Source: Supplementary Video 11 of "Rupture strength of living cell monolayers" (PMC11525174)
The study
The authors grow single-layer sheets of MDCK II (dog kidney epithelial) cells between two test rods, digest away the collagen support so that the sheet hangs freely in medium, and pull on it to study the mechanics of epithelia under large deformation. They also test the roles of keratin filaments and desmosomes.

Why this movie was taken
It shows a control monolayer, from a line stably expressing a non-silencing shRNA (NS-shRNA), for comparison with a line depleted of the desmosomal protein desmoplakin. One rod is displaced by a motorised manipulator so that the sheet is stretched at a constant 1% of its initial length per second. Low-magnification (2x) bright-field imaging, a single greyscale panel; no fluorescent marker is reported for this movie. One image per second; the clock printed top left is in seconds and runs from -8 s to 407 s, with 0 the onset of stretch. Scale bar 500 µm.

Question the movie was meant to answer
How do the shape and integrity of a control monolayer change over time during a constant-rate stretch, and where and when do any changes occur?

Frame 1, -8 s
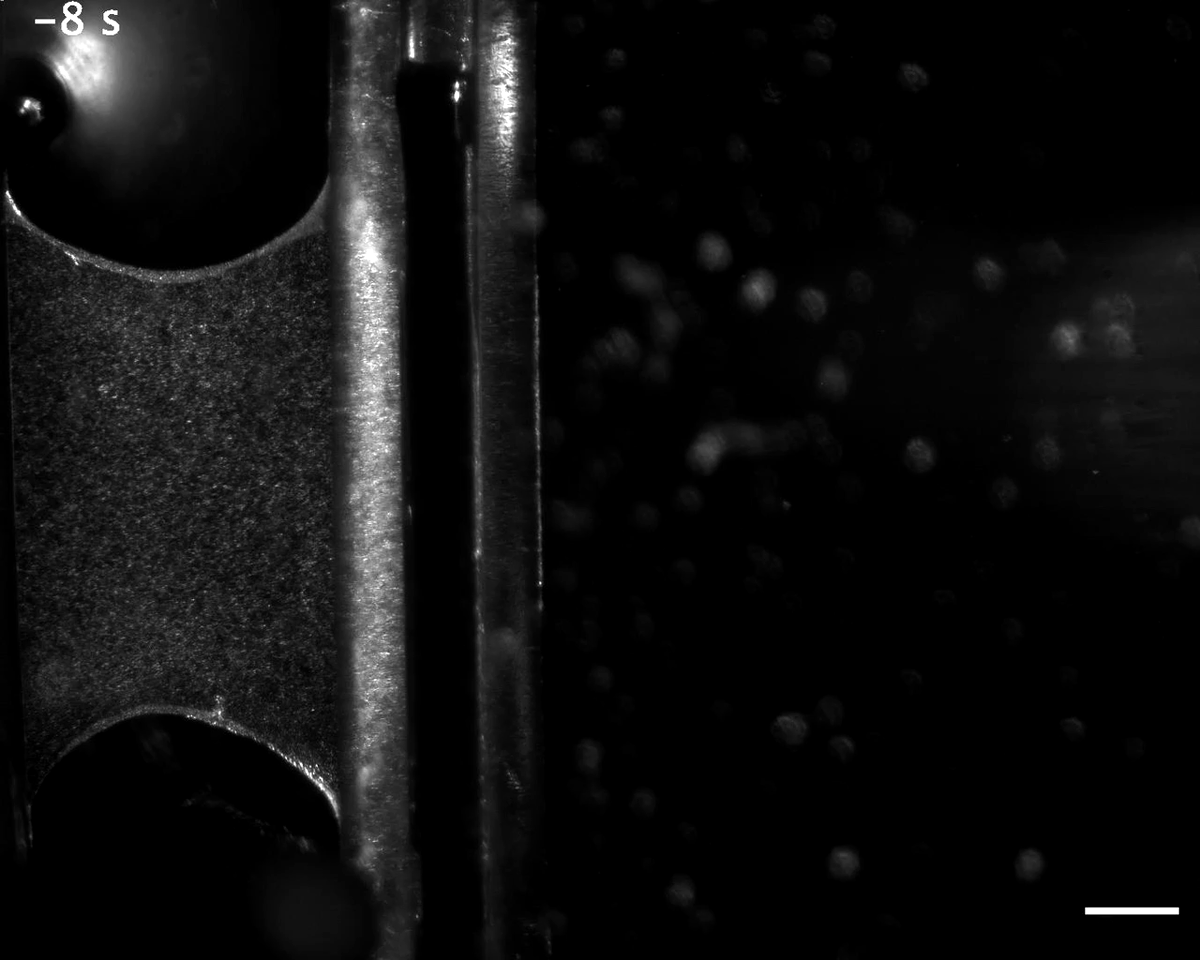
The tissue is a one-cell-thick MDCK sheet with no substrate beneath it, hanging between two rods about 1.7 mm apart, so any load must pass from cell to cell. In epithelia generally, adherens junctions link neighbours through their contractile actomyosin cortices, while desmosomes, via desmoplakin, join their keratin networks. Other work holds that actin largely sets the response at small deformation and intermediate filaments at large strain (PMC13558057). Because this control line carries a non-silencing shRNA, its desmoplakin should be intact, making it the reference for how far a normally coupled sheet extends before it fails. At 1% per second, stretch should be slow enough for some cortical remodelling, but probably too fast for division or much neighbour exchange to relieve it.

Eight seconds before stretch, the sheet is continuous, with fine, even granular scattering from its cells and no visible hole or tear. Both free edges bow inward, narrowing the sheet from well over 3 mm at the rods to about 2.4 mm midway, as expected if resting contractility already holds it under tension. The brighter rims probably mark cells thickened or curled at the edges, where they lack neighbours on one side; bright-field scattering alone cannot distinguish these. Individual junctions and filaments are not resolved.

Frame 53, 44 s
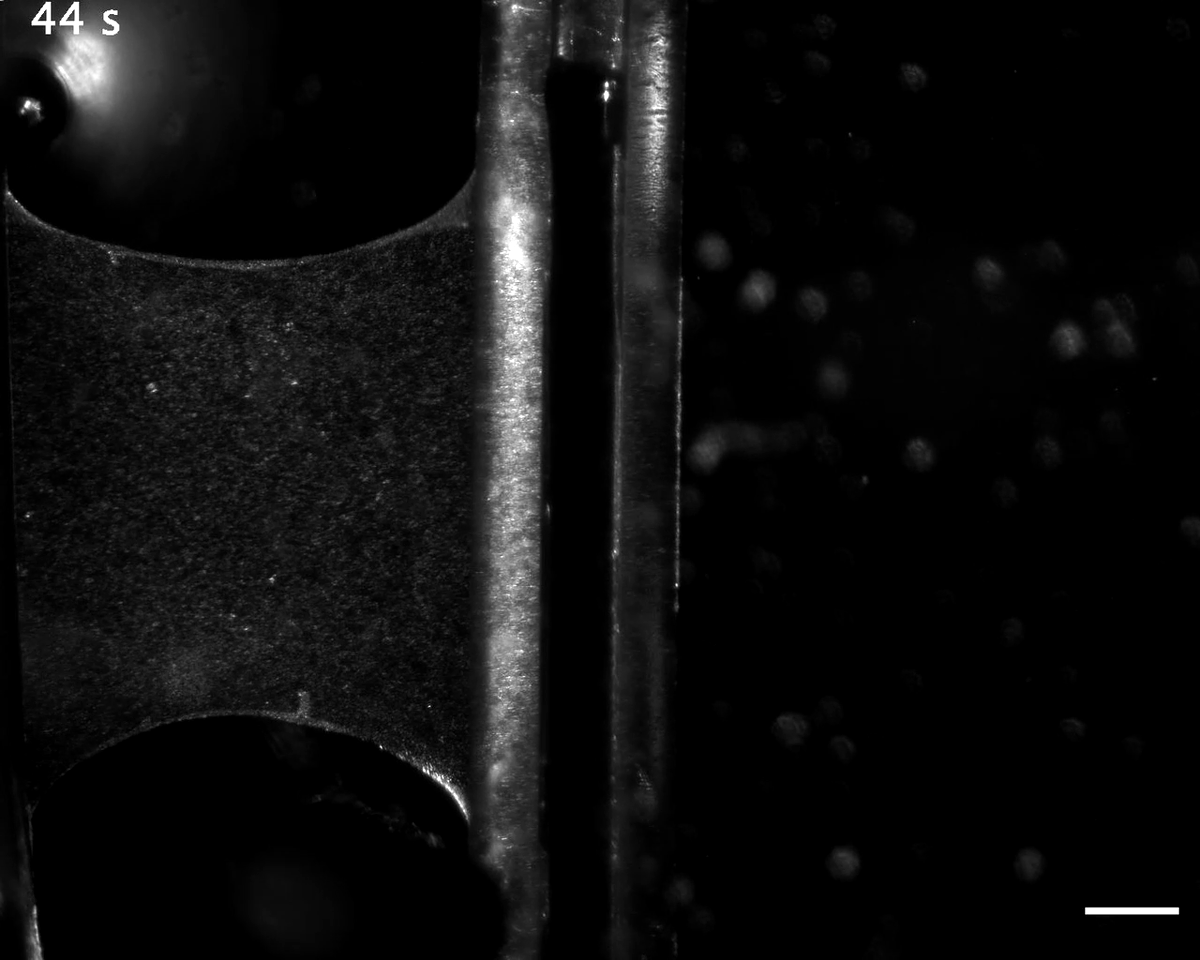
The sheet is now extending under load, with its junctions holding, but its cells take less strain than the rods impose. By 44 s the rod gap has grown from about 1.7 to 2.5 mm, roughly 45% strain, whereas specks inside the sheet separate by only about a third. The rest is gained at the ends: near the stationary rod a bright speck comes out from the rod's edge at about 11 s and then drifts into the span. Tissue that lay on or behind the rod is therefore probably peeling or sliding free, although a few overstretched cells at the attachment could also contribute. Away from the rods the strain is evenly shared, and no hole or edge notch appears.

The sheet does not narrow as it lengthens: its waist stays near 2.4 to 2.5 mm, and both free edges flatten. Rising tension along the pull probably straightens these edges, while the rods restrain sideways contraction. Cells have probably elongated and thinned at near-constant volume. The dimmer granular scattering fits, though it could partly reflect illumination. Actomyosin probably still carries most of the load, with keratin only beginning to tighten; neither network is visible here.

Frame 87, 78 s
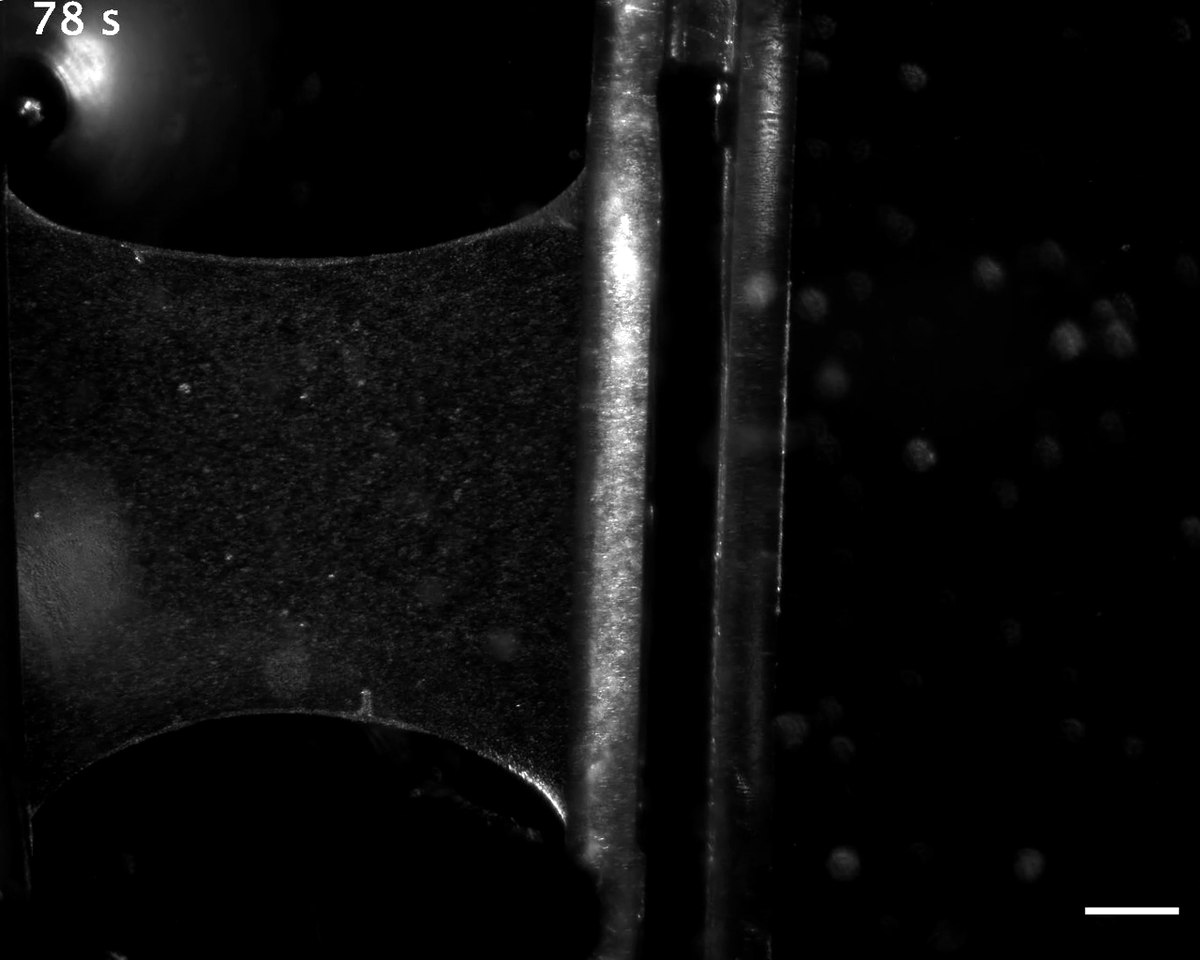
The control sheet keeps stretching almost uniformly, with its cells still coupled to one another and to both rods. The rod gap reaches about 3.1 mm, roughly 80% strain. Marks on both free edges and in the interior keep their fractional positions between the rods, so no band of tissue is softening or yielding at this scale. No crack has opened, including at the attachment corners, where stress often concentrates.

The waist stays near 2.4 mm, so the sheet has gained about a quarter more area since 44 s without narrowing. At constant volume its cells would thin in proportion, probably by flattening and elongating along the pull. Cortical actin typically turns over within tens of seconds, so part of the actomyosin stress may be dissipating, while keratin linked through desmosomes probably straightens and takes more load. Shape alone cannot show that handover. The growing glow by the stationary rod appears to advance with the moving rod, suggesting out-of-focus light rather than tissue damage.

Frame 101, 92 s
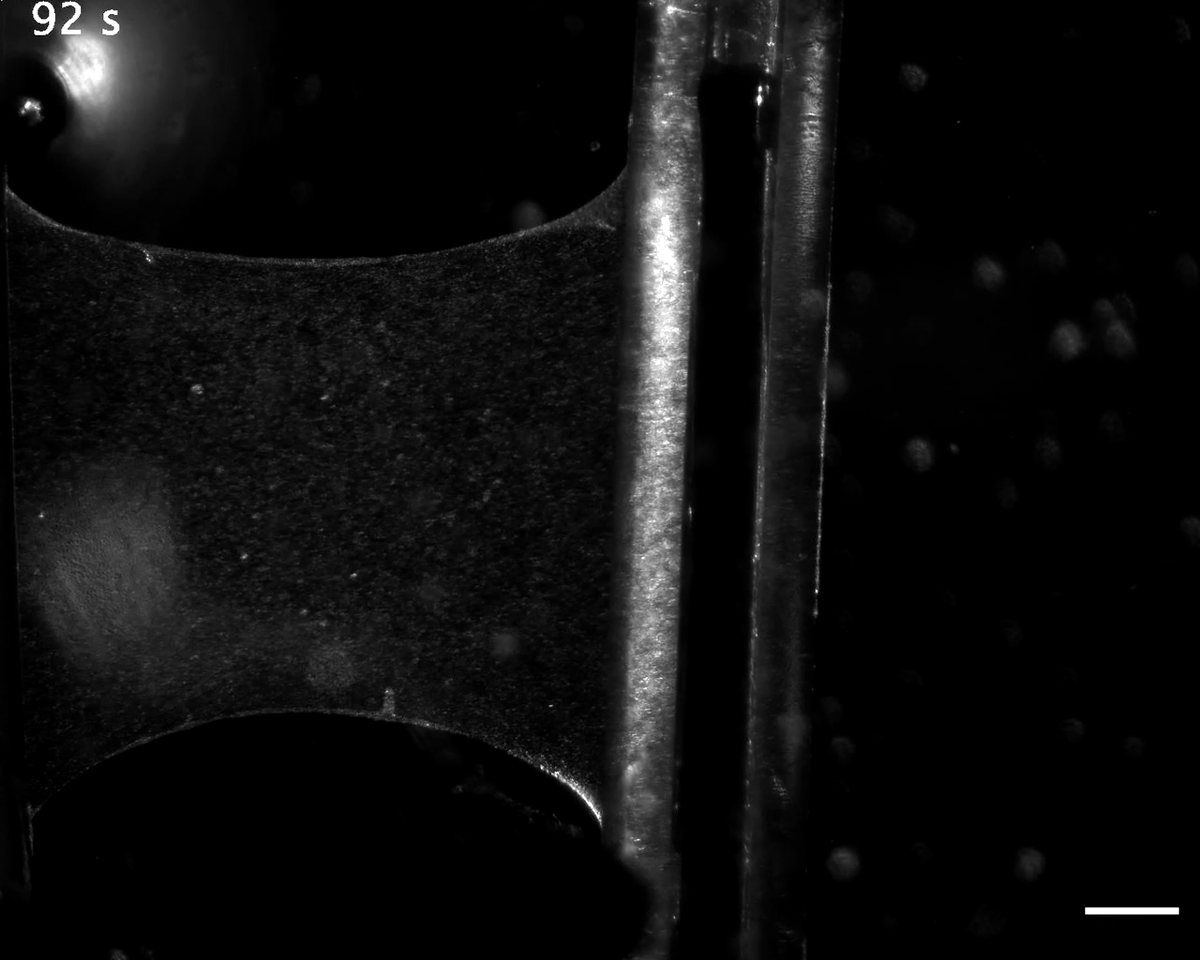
The cells keep sharing the stretch evenly across the middle of the sheet, with no visible break in cell-cell coupling. The rod gap has grown to about 3.25 mm, roughly 90% strain; interior cells have lengthened by nearer 75%, because some early extension was gained beside the rods. Over these 14 s marks on both edges and inside the sheet keep nearly the same fractional positions, so nothing yields suddenly. The fold at the upper corner by the moving rod stays intact, with no notch starting there.

The waist remains near 2.4 mm, so the average cell has probably thinned further. Each second now adds only about half a percent of the current length, because the rod speed is fixed to the initial length. Cortical actin may therefore have relatively more time to remodel, while straightened keratin held by desmosomes probably takes a growing share of load; neither is visible here.

The glow near the stationary rod travels with the moving rod, while an adjacent tissue speck moves only a little, supporting an optical origin.

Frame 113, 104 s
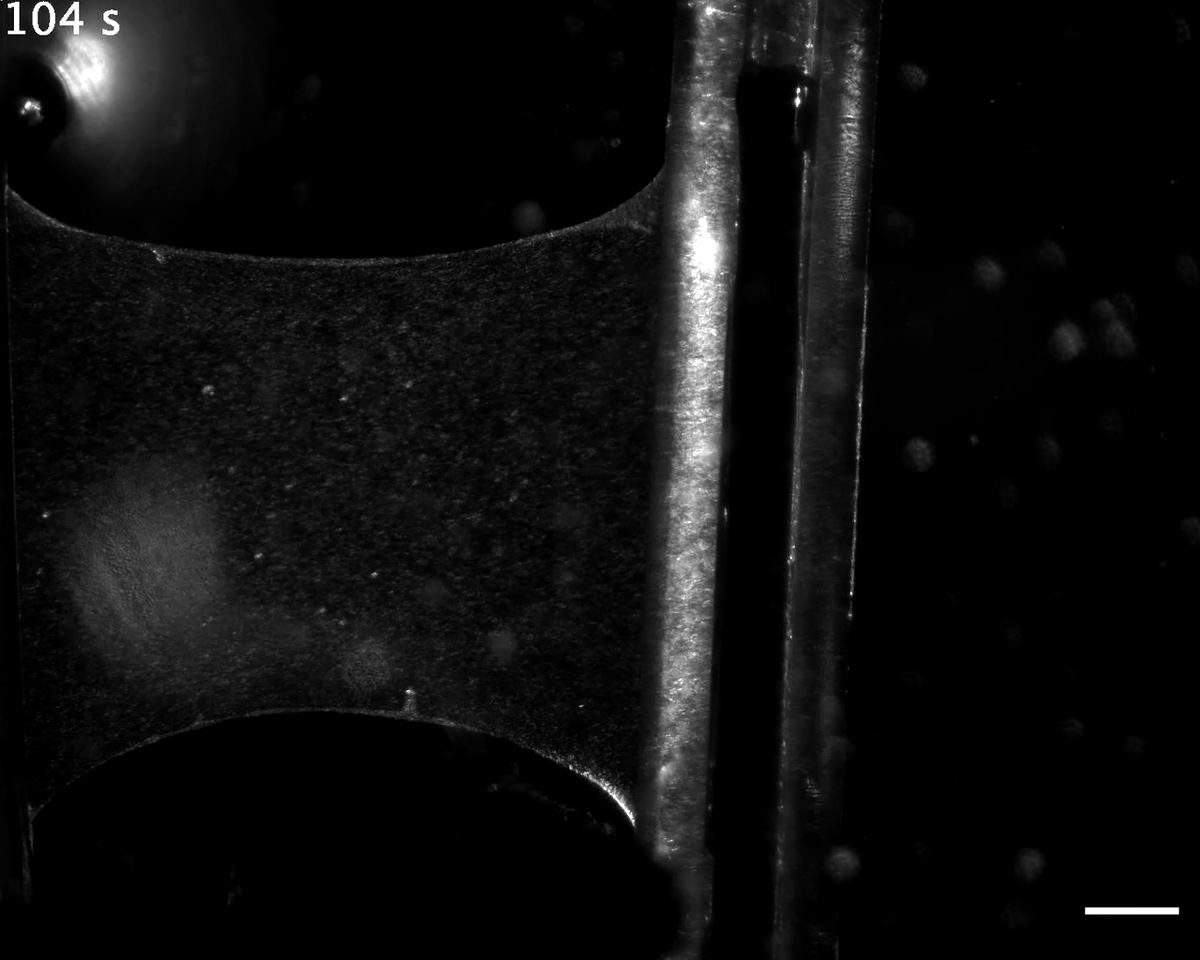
The rods reach about twice their starting separation with the cells still coupled, so control junctions are transmitting load without any visible failure. The rod gap reaches about 3.45 mm, roughly 100% strain, while interior cells have lengthened by about 80 to 85%. Specks near the stationary rod, in mid-tissue and along both free edges shift their fractional positions by less than about 1% in these 12 s, which argues against sudden softening. Specks beside the stationary rod nevertheless keep gaining slightly on their even share, as if a little tissue is still being drawn from that attachment.

The waist remains about 2.4 mm. At constant cell volume, mean cell thickness would be roughly 55% of its starting value. Cells would also need extra surface, probably drawn first from lateral walls as they flatten, and perhaps from microvilli and membrane folds. Keratin bundles joined through desmosomes are probably now taut enough to spread load between cells and limit overstretching of weaker ones; the uniform deformation of the middle is compatible with this but does not prove it. The folded corner at the moving rod and both edges show no notch.

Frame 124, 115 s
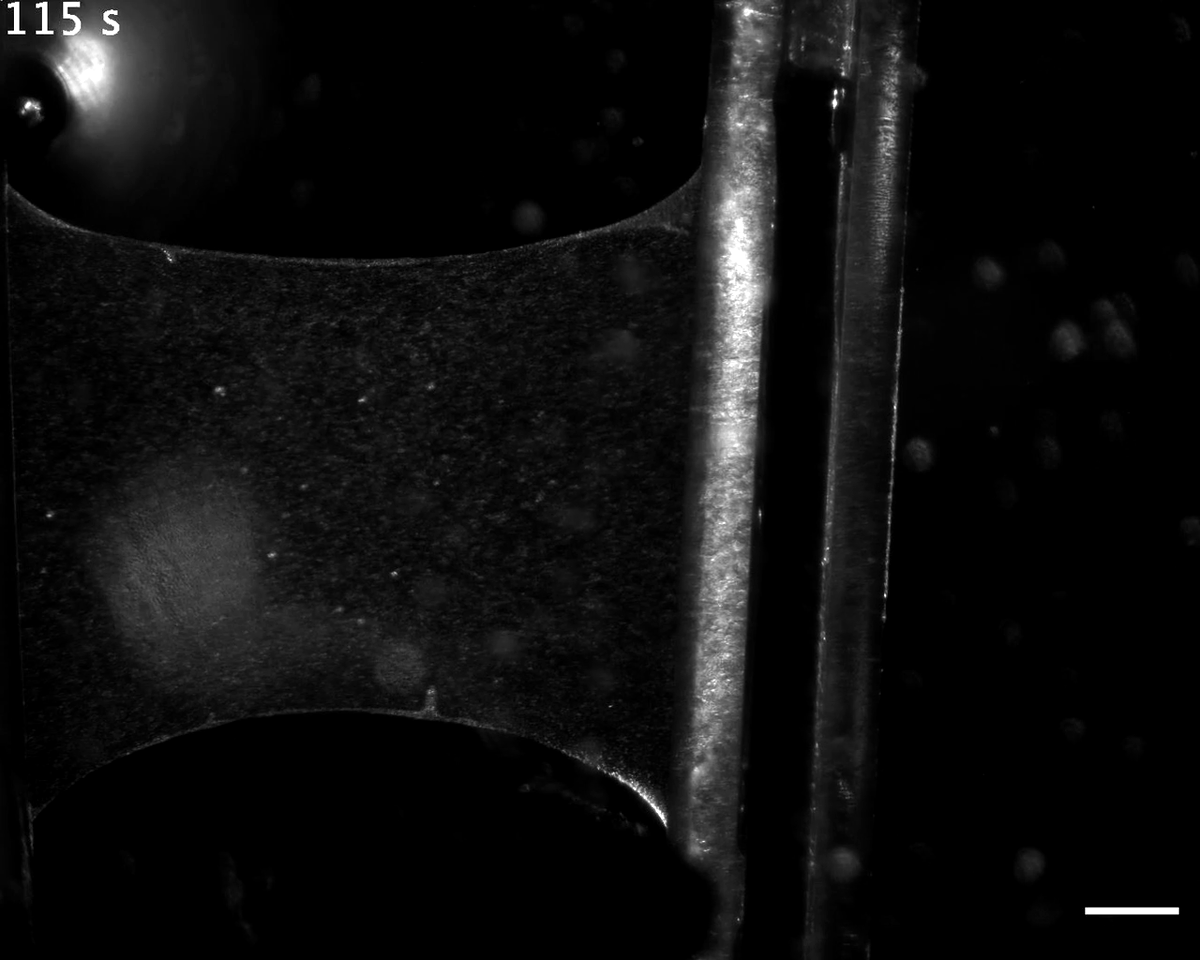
The control sheet's cells keep lengthening together, and their junctions hold without visible rupture at about 115% imposed strain, of which interior cells carry roughly 95%. The rod gap grows from about 3.45 to 3.65 mm in 11 s, still close to 1% of the initial length per second. Interior specks take about nine-tenths of each increment evenly, and the small remainder enters beside the rods, so extension is still mostly shared rather than concentrated in one band.

Those same specks move along the pull with almost no sideways displacement, and the waist stays near 2.4 mm. The cells in the interior are therefore not converging laterally, which strengthens the earlier inference: if volume is conserved, thinning must accommodate nearly all the stretch, with little contribution from cells narrowing or exchanging neighbours. Taut keratin linked through desmosomes probably helps to even out strain among cells, but regional uniformity cannot reveal differences between individual cells. Both free edges and the folded corner remain intact, with no nascent crack at this resolution.

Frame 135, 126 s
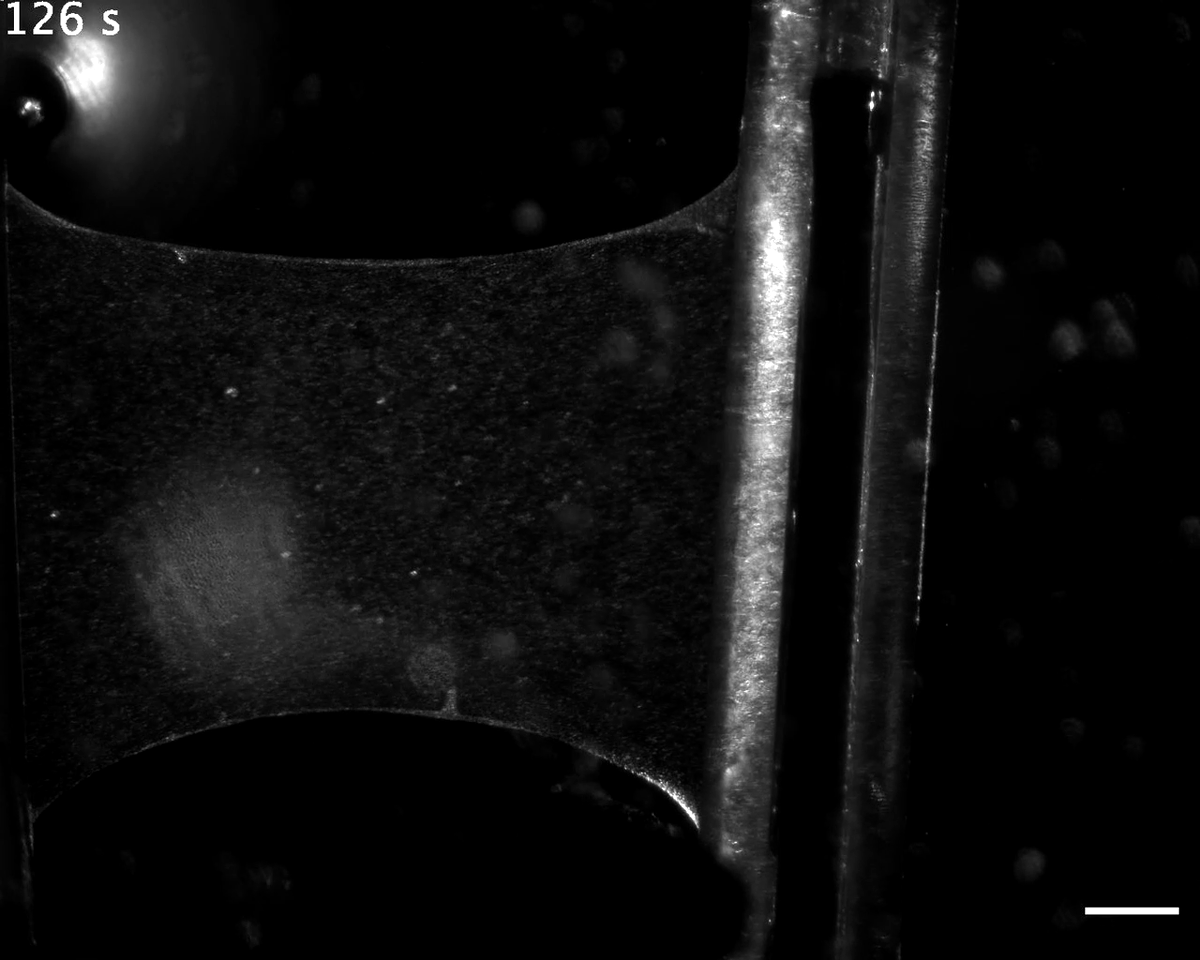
The control sheet's cells keep stretching together, and their junctions hold at about 125% imposed strain, roughly 100% in the interior. The rod gap widens from about 3.65 to 3.8 mm at a steady rate. Interior specks and the small projection on the lower free edge show no jump in position, so the tissue makes no sudden local yield or recoil, although the slow gain beside the stationary rod continues. The waist stays near 2.4 mm, so cells are probably still thinning rather than converging sideways.

Extension this even in the middle, at about twice the cells' starting length, would fit a tissue whose stiffness does not fall with strain, since a softening region would be expected to stretch ahead of its neighbours. Taut keratin joined through desmosomes could provide that resistance, but force is not shown here. Both free edges and the folded corner remain free of notches. The faint patches near the moving rod barely move as the tissue passes, so they are probably out-of-focus debris rather than lesions.

